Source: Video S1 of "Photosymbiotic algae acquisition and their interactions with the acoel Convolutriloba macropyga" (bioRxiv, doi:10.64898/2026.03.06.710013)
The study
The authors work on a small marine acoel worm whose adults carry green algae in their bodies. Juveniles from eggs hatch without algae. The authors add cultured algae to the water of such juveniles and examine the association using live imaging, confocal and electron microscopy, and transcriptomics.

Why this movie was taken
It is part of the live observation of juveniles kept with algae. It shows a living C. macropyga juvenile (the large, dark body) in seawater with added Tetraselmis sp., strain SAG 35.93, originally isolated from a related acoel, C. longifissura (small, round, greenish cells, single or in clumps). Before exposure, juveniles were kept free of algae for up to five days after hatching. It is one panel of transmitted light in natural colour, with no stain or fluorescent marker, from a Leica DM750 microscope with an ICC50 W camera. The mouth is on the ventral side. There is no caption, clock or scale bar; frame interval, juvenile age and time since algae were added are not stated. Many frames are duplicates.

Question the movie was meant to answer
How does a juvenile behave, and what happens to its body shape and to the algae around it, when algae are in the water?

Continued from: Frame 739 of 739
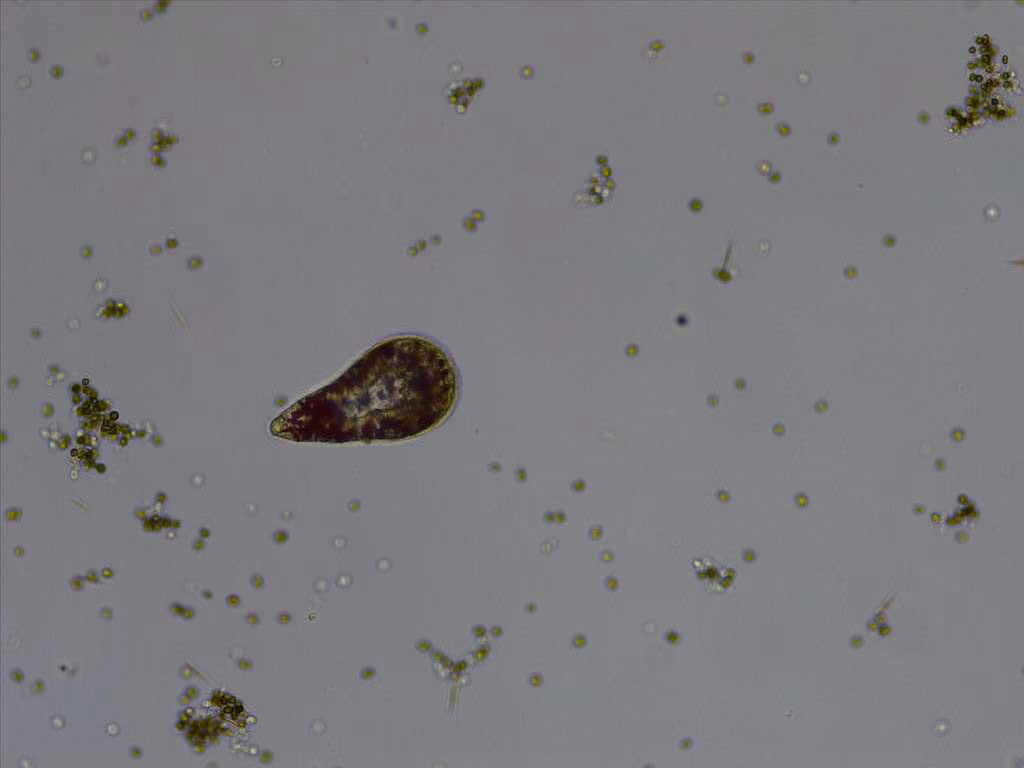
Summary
The juvenile is a soft, muscular worm whose ciliated surface apparently moves water as well as the body. The frame interval is unknown, so times are frame numbers. From frames 1 to about 421 it swings, shortens and lengthens around a nearly fixed tail, bending into the large algal clump by about 247 and away from it by 399. Longitudinal muscles probably make the bends, and circular muscles the reaches. It stays bent through 479–497 while slipping slowly forward, then creeps on, mostly after 551. It is shortest at about 380 and, end to end, longest at about 625, some 1.4 times as long. By 739 it is a plump teardrop; its centre has moved nearly a body length and its axis has turned 60–70 degrees.

Its cilia probably drive the flow seen from the first frames: algae approach the broad end, speed up along a flank, then drift tailward and outward, slowing. By 551 a small clump ahead has been swept along the body, and by 739 it lies well behind. Most algae elsewhere stay settled, and none is visibly swallowed.

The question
The movie answers partly. Behaviour and shape are clear: the juvenile explores by repeated bending, shortening and stretching, with little net travel until late (frames 57, 211–305, 399, 551, 619–739). It bends both toward and away from the large clump, so attraction is not shown. Algae near it are drawn in, carried along the flanks and released (57, 211, 305, 551, 701), while the large clump stays mostly intact. Uptake is unanswered. Two algae covered by the body, at about 430 and 623, reappear in the same places at about 601 and 649–677, so disappearing at the edge is usually just covering. One covered at about 579 is missing when its place is exposed at about 731, and could have been pushed, carried off or swallowed. The ventral mouth is hidden and pigment could mask swallowed cells. Without an alga-free control, none of the behaviour can be called a response to algae. In another movie of this study a curled juvenile turns with an algal clump held against it; this one gathers no such clump.

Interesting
1. Inflow reaches more than a body length: single suspended cells and even a clump ahead creep toward the worm, while farther algae hardly move. A tethered worm may pump water and so raise encounters with symbionts. I am fairly confident of the flow, less so of its role in uptake. Track beads and killed algae, with and without blocking cilia.

2. The tail behaves like a loose, renewable hold: it pivots, slips slowly forward through 479–497 and steps forward by 701. It might convert ciliary thrust into pumping. Confidence is moderate, since drag could do the same. Image the tail from below, stain for adhesive secretions and test its grip under flow.

3. Most Tetraselmis lie still or clumped beside pale, probably shed walls, so many may be non-motile and encounters may depend on the host. Settled cells can be passed over unmoved, so suspended ones may be easier to catch; that is a guess. In a related acoel, juveniles do ingest free Tetraselmis (PMC4183113). Compare uptake of motile and settled cells using fluorescence, imaging the mouth from below.

